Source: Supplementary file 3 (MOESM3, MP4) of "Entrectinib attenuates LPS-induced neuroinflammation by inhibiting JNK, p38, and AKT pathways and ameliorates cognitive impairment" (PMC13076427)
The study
The authors test whether Entrectinib, a TRK inhibitor used against cancer, affects inflammatory responses to lipopolysaccharide (LPS) in cultured mouse microglia and in mice, and how microglia handle amyloid beta (Aβ).

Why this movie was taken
It is one of three live-imaging movies of the Aβ phagocytosis assay. BV2 mouse microglial cells were given LPS (200 ng/mL) or PBS for 30 min, then Entrectinib (1 µM) or DMSO for 23.5 h. Pre-incubated Alexa Fluor 488-labelled Aβ1-42 (green) was added immediately before imaging on a high-speed confocal microscope at 37 °C and 5% CO2. The grey-blue image appears to be transmitted light. Single panel, 50 frames. The caption gives no treatment; by file order this may be the LPS-only group, but that is unsure. The text says imaging lasted 1 h; the printed clock appears to run from 0 to 49 s, one second per frame, so true timing is uncertain. The scale bar appears to read 10 µm.

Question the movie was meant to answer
Where is the labelled Aβ relative to the cells, and does its distribution or amount change over the recording?

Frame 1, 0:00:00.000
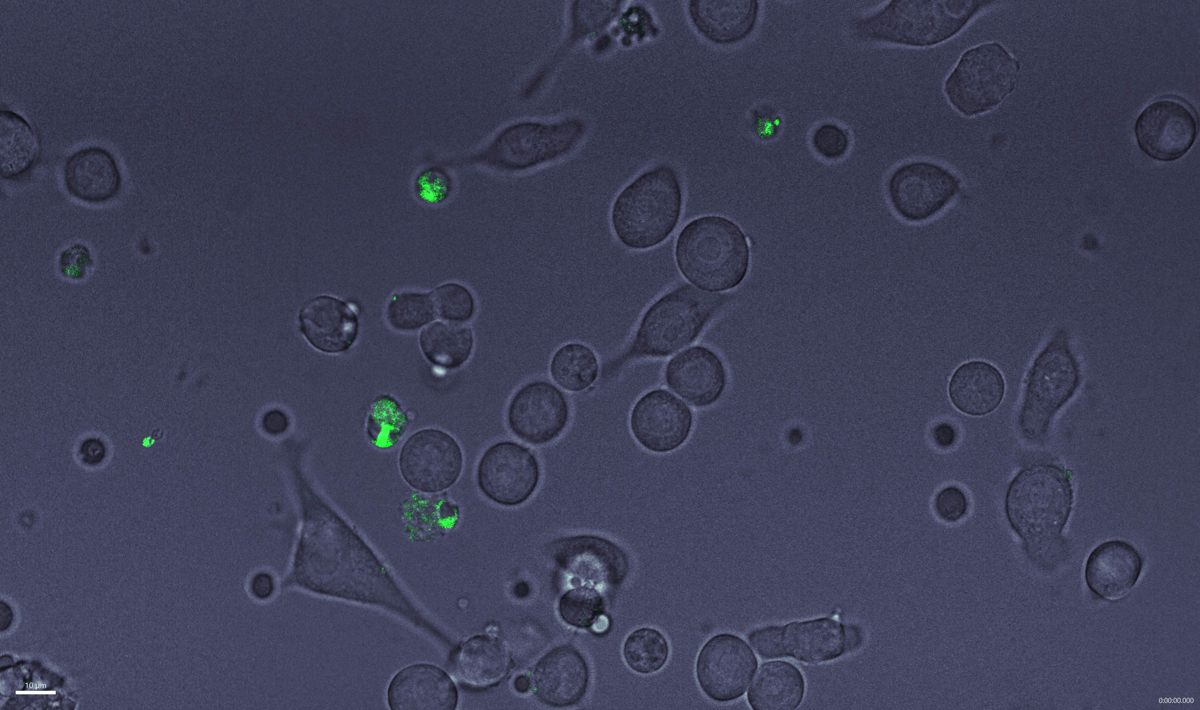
BV2 microglia are immortalised mouse stand-ins for the brain's resident phagocytes. In microglia generally, surface receptors, including scavenger receptors and TREM2, bind aggregated Aβ. Actin-driven membrane then draws it into phagosomes that mature into lysosomes, while small soluble species can also enter by fluid-phase uptake. LPS acts through TLR4 to switch on inflammatory signalling and can shift this uptake either way, and the assay asks whether Entrectinib changes it. Pre-incubating the labelled Aβ1-42 probably let it aggregate, so bright spots are likely to be clumps rather than single peptides.

At the start, the population is mixed: many cells are smooth and rounded, while a few are spindle-shaped or send out long processes, a sign of firmer adhesion. Nearly all of these intact cells carry little or no Aβ, with only an occasional speck at an edge, as on one cell of a touching trio. The Aβ is instead concentrated on a few small, granular bodies, one at the tip of a spindle cell's process, plus a free clump. These bodies are mostly smaller than the intact cells and are probably dying cells or fragments, whose exposed lipids and leaky membranes can bind Aβ. Signal over them therefore does not prove phagocytosis, and a single plane cannot separate surface-bound from internalised Aβ.

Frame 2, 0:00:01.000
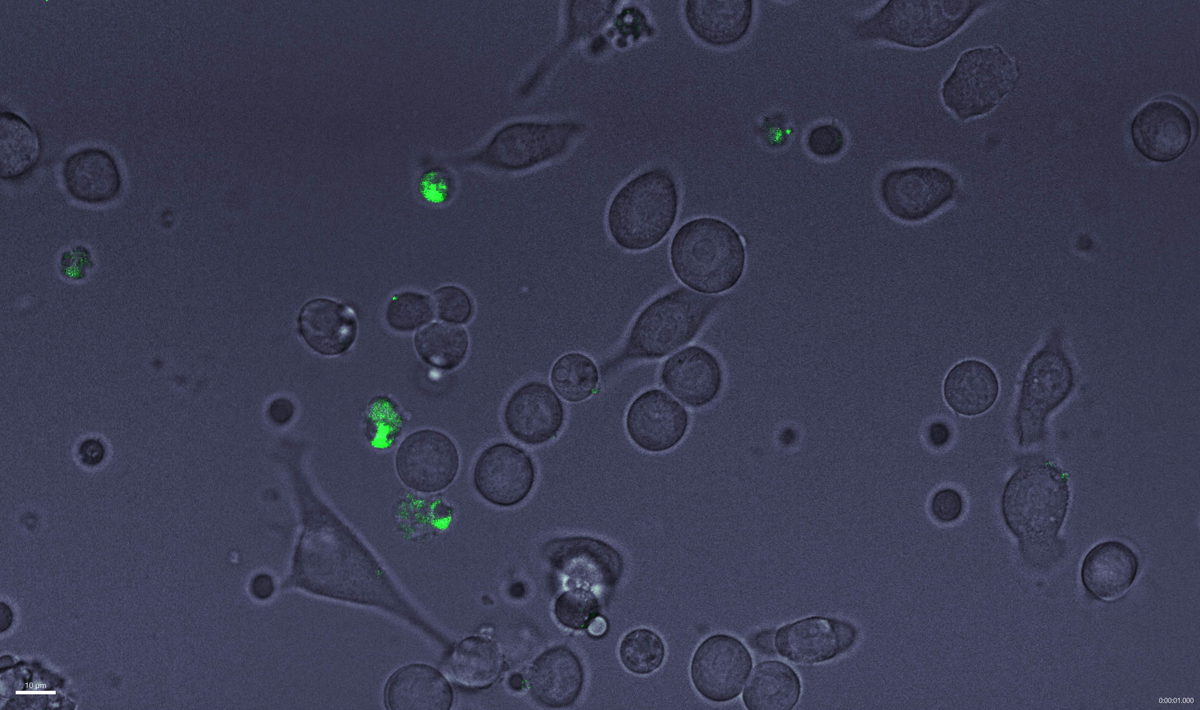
The microglia remodel their edges while most Aβ stays on the same granular bodies. The elongated cell near the lower edge has pulled in its lobed ends and become more oval, which takes actomyosin-driven cortical change. That is a lot for one second. If 50 frames span the stated hour, each step is about 70 s, a more plausible pace, so the clock probably counts frames.

A few intact cells now show Aβ specks at their margins: a small rounded cell, which has also shifted slightly, gains one on its outer edge, and a broad cell on the right has several where there was only a trace. This fits early surface capture by receptors or sticky membrane, but the specks could simply have come into focus, and none is clearly internal. The free clump has left view with no intact cell beside it to engulf it, so it probably drifted away or out of the focal plane.

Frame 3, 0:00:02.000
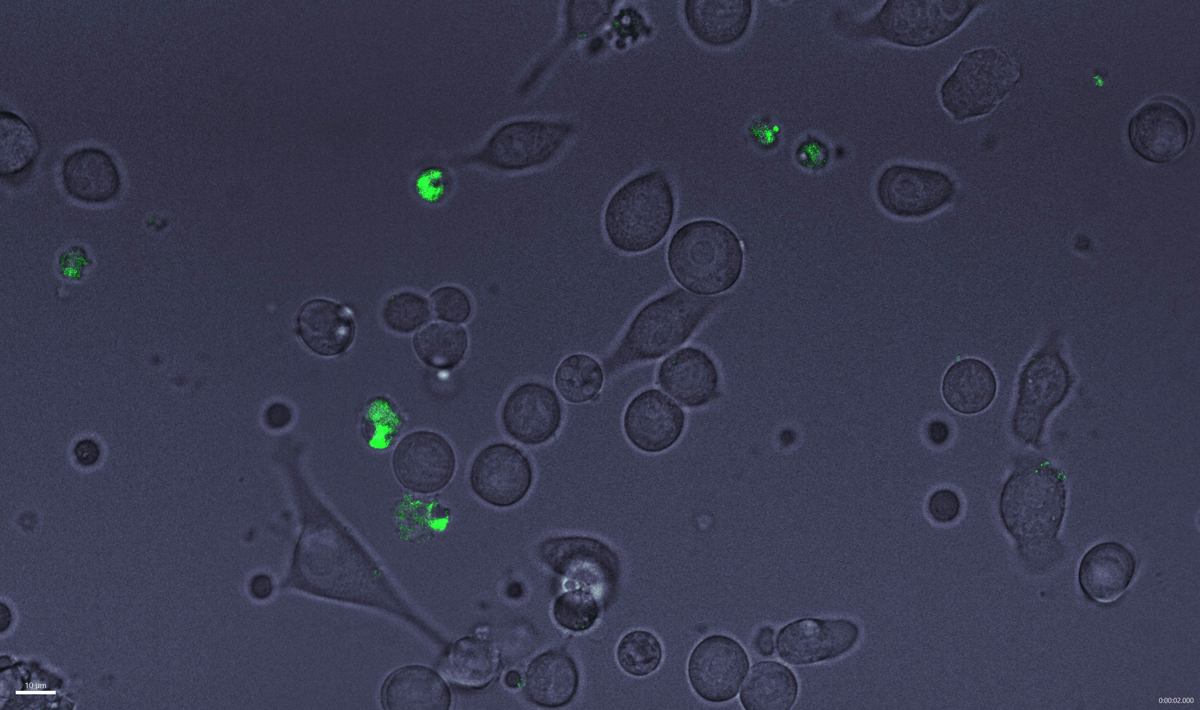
The small, probably dying bodies still hold most of the Aβ, and one more joins them. Beside the speckled body near the top, a smooth dark sphere about 8 µm across becomes slightly smaller, granular and Aβ-positive within one step, and a tiny dark fragment now lies next to it. Sudden loss of membrane integrity would explain the new texture, the fragment and the label together, with Aβ reaching newly exposed contents or lipids; rolling or settling into the focal plane remains possible. Neither involves phagocytosis, so labelled area can rise without it. A free clump also appears at upper right, away from any cell.

The intact microglia gain little. The small rounded cell has shifted and lost its edge speck, and the trio's speck has nearly gone, so my suggestion of early surface capture is weaker there; loose contact or focus fits better. The broad cell on the right keeps its marginal specks, making attachment more likely, though not internalisation. One rounded cell in the central group extends a small pointed protrusion, probably actin-driven, with no Aβ at its tip.

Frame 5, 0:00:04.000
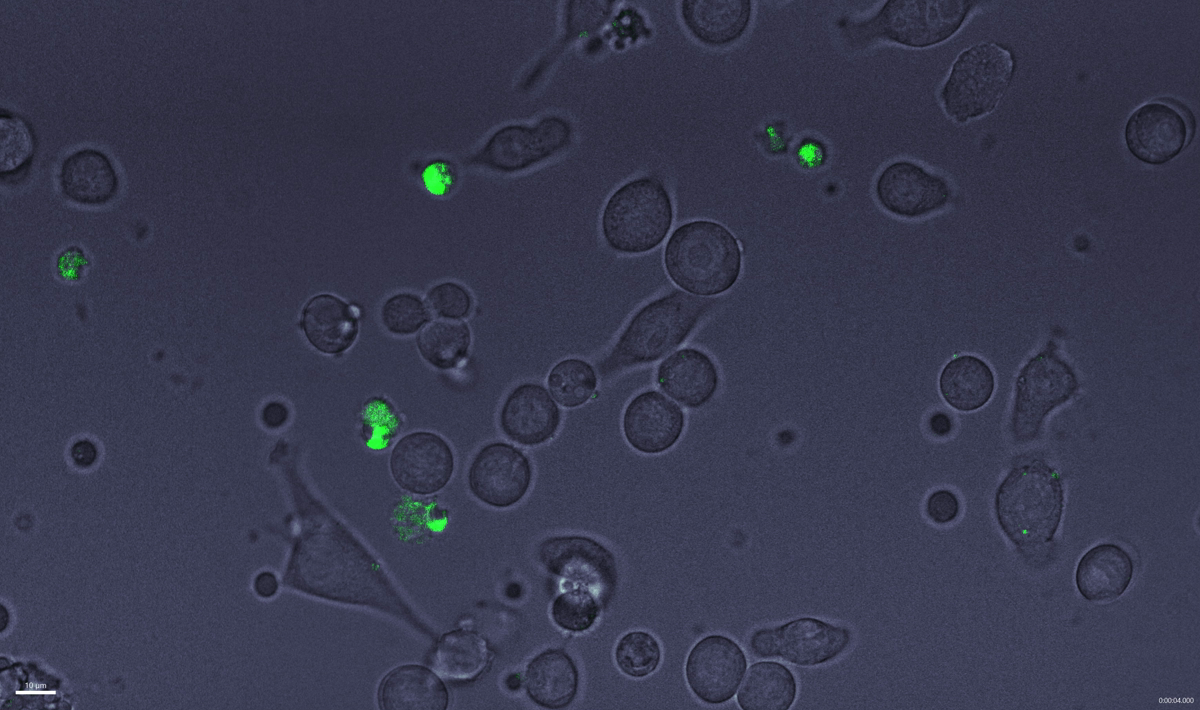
The small, probably dying bodies still dominate Aβ binding, and most of them gain label together. Of the pair near the top, the newer body becomes compact and intensely Aβ-positive while its neighbour shrinks and dims. The body at the spindle cell's process tip fills in, and the small granular body at far left and both large remnants in the lower centre also gain. Gains on so many bodies, with Aβ freshly added, make continuing binding the better explanation, though rolling or focus could contribute and would best explain the one neighbour's loss.

Among intact microglia, the broad cell on the right now carries a bright speck well within its outline, and it has persisted beyond a single frame. That fits attachment or early uptake, but Aβ on the upper or lower membrane would look the same. Two cells in the central group gain faint edge specks.

Cell shape changes faster than Aβ loading: the rounded cell's pointed protrusion retracts, the spindle cell swells into a lobe at its far end, and the lower elongated cell tapers again, probably through actomyosin remodelling. None of these movements visibly captures a clump.

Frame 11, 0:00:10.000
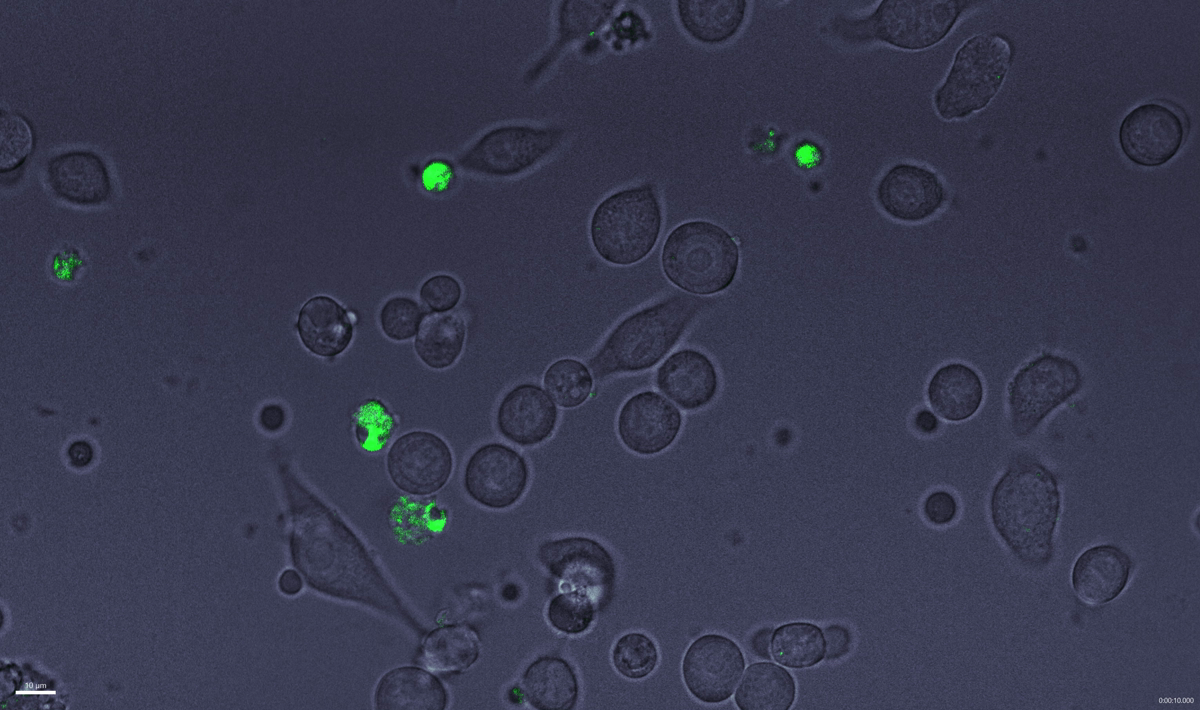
The intact microglia keep remodelling, but this brings little Aβ into them. The large triangular cell at lower left steadily draws in its broad side and becomes a narrower spindle, probably by releasing adhesions and contracting its actomyosin cortex. The lower elongated cell rounds centrally between two smooth lobes. Near the top, the spindle cell loses its end lobe and moves closer to the Aβ-loaded body at its process tip, yet that body stays outside it, so contact has not become engulfment.

The granular bodies retain most of the Aβ. A small dark body beside a rounded cell at the bottom, which had carried only scattered specks on the side facing its neighbour, gains a steadier signal, fitting binding to probable debris. A small unlabelled particle stuck to the outer edge of a large rounded cell since the start flickers with faint Aβ. The vacuolated cell in the central group keeps a flickering speck at its margin, not in its visible vacuoles. The broad right-hand cell's specks come and go and have almost faded, weakening my suggestion of stable attachment or uptake; loss of focus or detachment could explain this.

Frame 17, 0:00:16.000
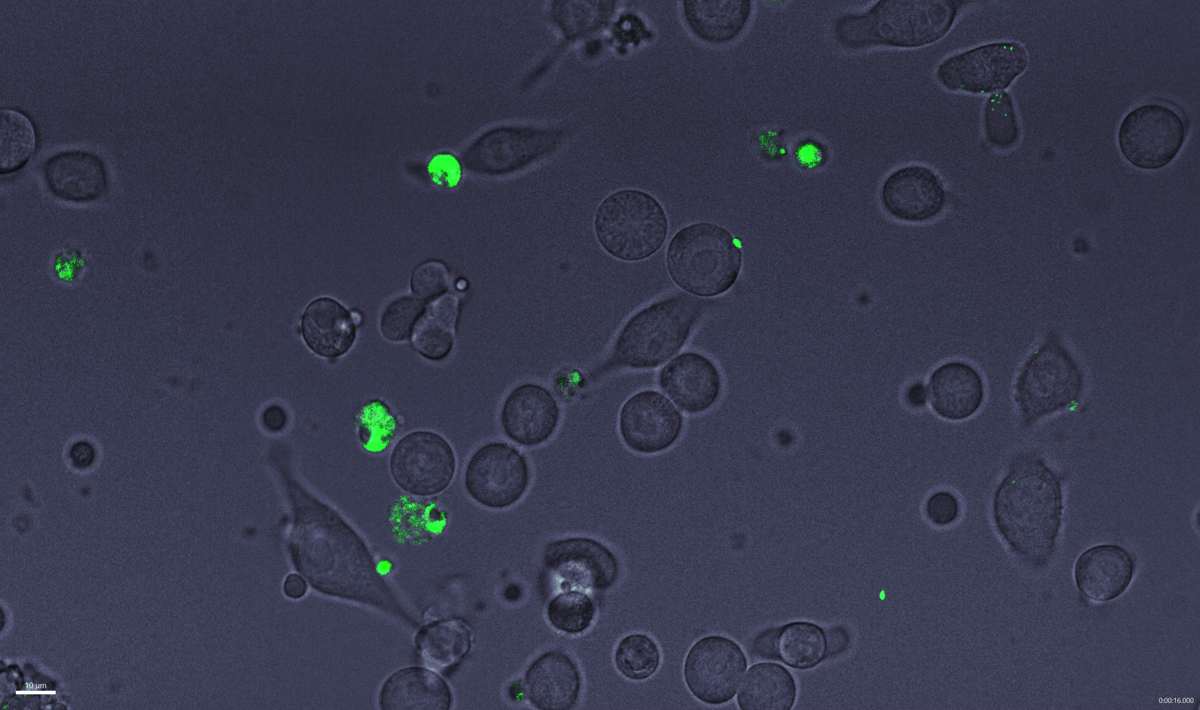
A microglial cell appears to die here, and Aβ accumulates on what remains. Between 0:11 and 0:12 the vacuolated cell in the central group abruptly collapses from about 12 µm to a much smaller granular remnant. It is Aβ-positive by 0:13, starting on the side that carried the flickering speck, and the signal roughly doubles by 0:14. Neighbouring cells stay in focus, so focal drift is unlikely. This order strongly supports my reading of the bright granular bodies as dead or dying cells: membrane failure probably exposes lipids and cell contents that bind Aβ. No death marker confirms this, and LPS cannot be assigned as the cause.

Larger clumps now sit against intact microglia for longer. One stays against the flank of the contracted spindle cell. On the large rounded cell, the particle already stuck to its outer edge becomes strongly Aβ-positive at 0:15, so Aβ has bound attached debris or a bleb rather than a free clump being captured; a faint speck also shows at times inside the opposite margin. Neither clump is visibly engulfed. The elongated cell at upper right pushes out a lobe, with Aβ specks near its narrow neck, while the pointed cell above the central group rounds up, possibly before mitosis.

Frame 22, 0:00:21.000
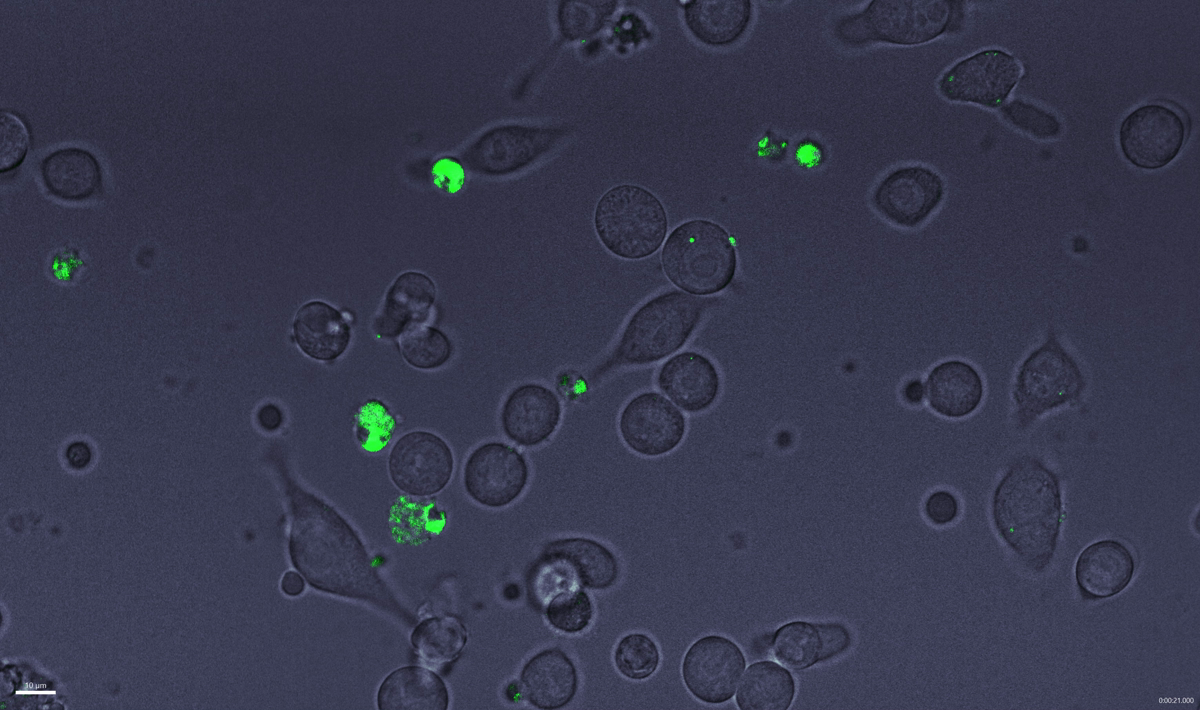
Aβ now persists for longer within the outlines of intact microglia, but only as small specks. In the large rounded cell with the labelled edge particle, the faint speck inside the opposite margin brightens and persists for three frames, vanishes, then a speck returns nearer the nucleus while the edge signal shrinks. A vesicle moving through the cytoplasm in and out of the focal plane would do this, making uptake plausible, though a clump sliding over the upper or lower membrane remains possible. The broad right-hand cell also holds a speck within its outline over three consecutive frames.

The clump against the contracted spindle cell fades in place without a matching signal inside, so it more likely loosened or left focus than was engulfed. Remnants still hold most Aβ, and the dimmer body of the upper pair regains discrete clumps.

The trio slides over itself and gains a speck at its outer edge. At upper right, the elongated cell's lobe swings outward and narrows, losing its specks, while specks remain on the main body; a nearby round cell becomes angular, probably renewing adhesion.

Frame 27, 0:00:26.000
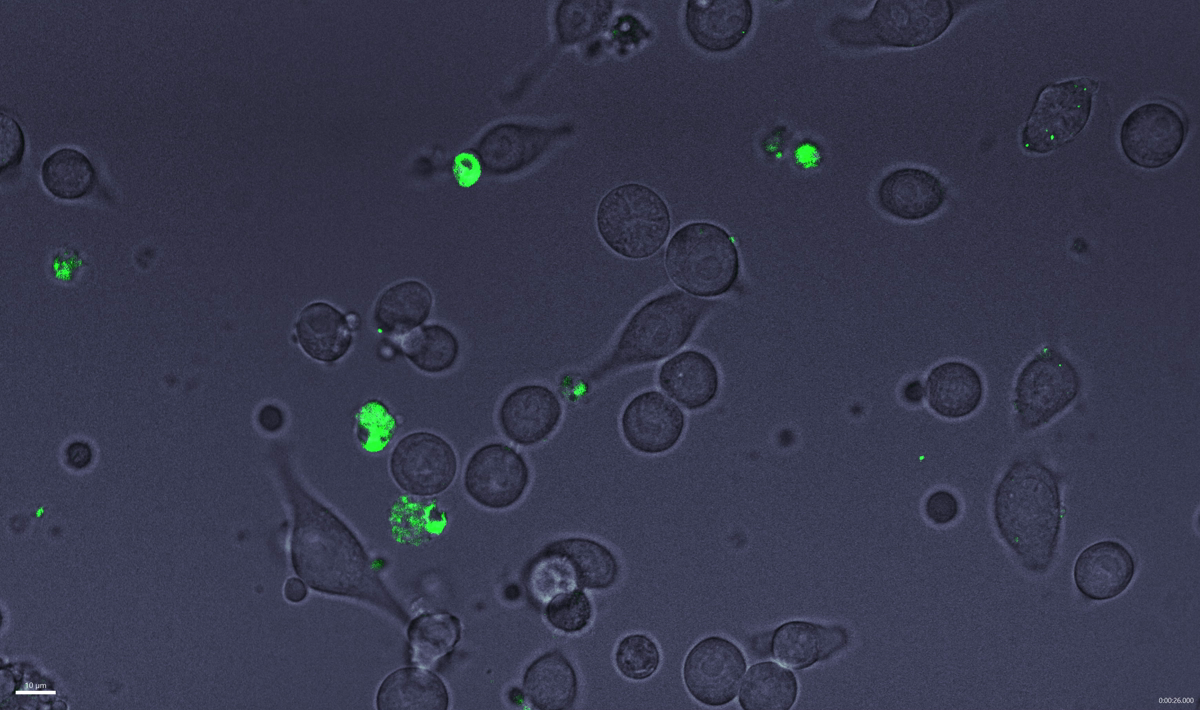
A motile microglial cell now gives the better sign of Aβ capture. At upper right, the elongated cell draws in its lobe, probably by actomyosin contraction, while its body shifts toward the space the lobe occupied. As it does so it gains several Aβ specks, and a cluster near its lower end persists while the cell turns and moves. Specks travelling with a cell must be attached or internalised, though which cannot be told here.

Evidence for uptake in the large rounded cell weakens: its inner speck vanishes, reappears once near the margin, then fades without accumulating, and its edge clump dims.

The spindle cell near the top has brought its Aβ-loaded body against its cell body, perhaps by shortening the process. The body stays distinct, its label surrounding a dark centre, so engulfment is still not shown. The angular cell becomes oval again, so any renewed adhesion was brief. Remnants still hold most Aβ.

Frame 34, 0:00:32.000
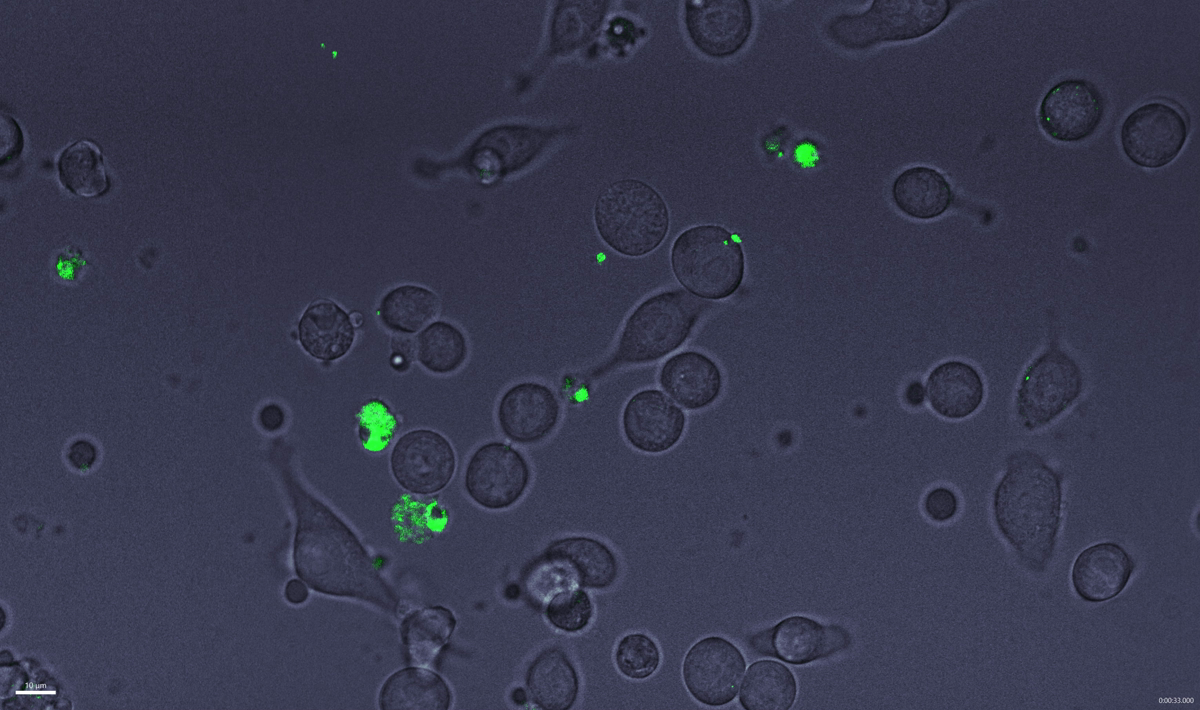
The spindle cell near the top draws its Aβ-loaded body onto its lower edge, so that the body overlaps the cell while still bulging slightly past it, the best candidate yet for engulfment of a dying cell with its bound Aβ. The label shrinks from a bright ring to a patch and then almost nothing by 0:33, while the body remains a refractile sphere. Alexa 488 is fairly insensitive to acid, and degradation would probably take longer, so the body has most likely risen out of the confocal plane. It may be riding on the upper membrane or sitting in a forming phagosome. Either way, labelled area falls without Aβ being cleared.

At far upper left another cell begins to fail: a rounded cell loses its smooth outline, then throws out and withdraws rounded blebs from about 0:30, resembling apoptotic blebbing, with no clear Aβ on it.

The large rounded cell's edge particle brightens again and a speck appears just inside it. At upper right, the motile cell rounds up; its specks peak at about ten near 0:29, several well inside its outline, then fewer remain in focus, mostly near the margin. Specks kept through rounding support attachment or uptake. Its oval neighbour sends out a thin, bulb-tipped process without capturing Aβ. Remnants still dominate.

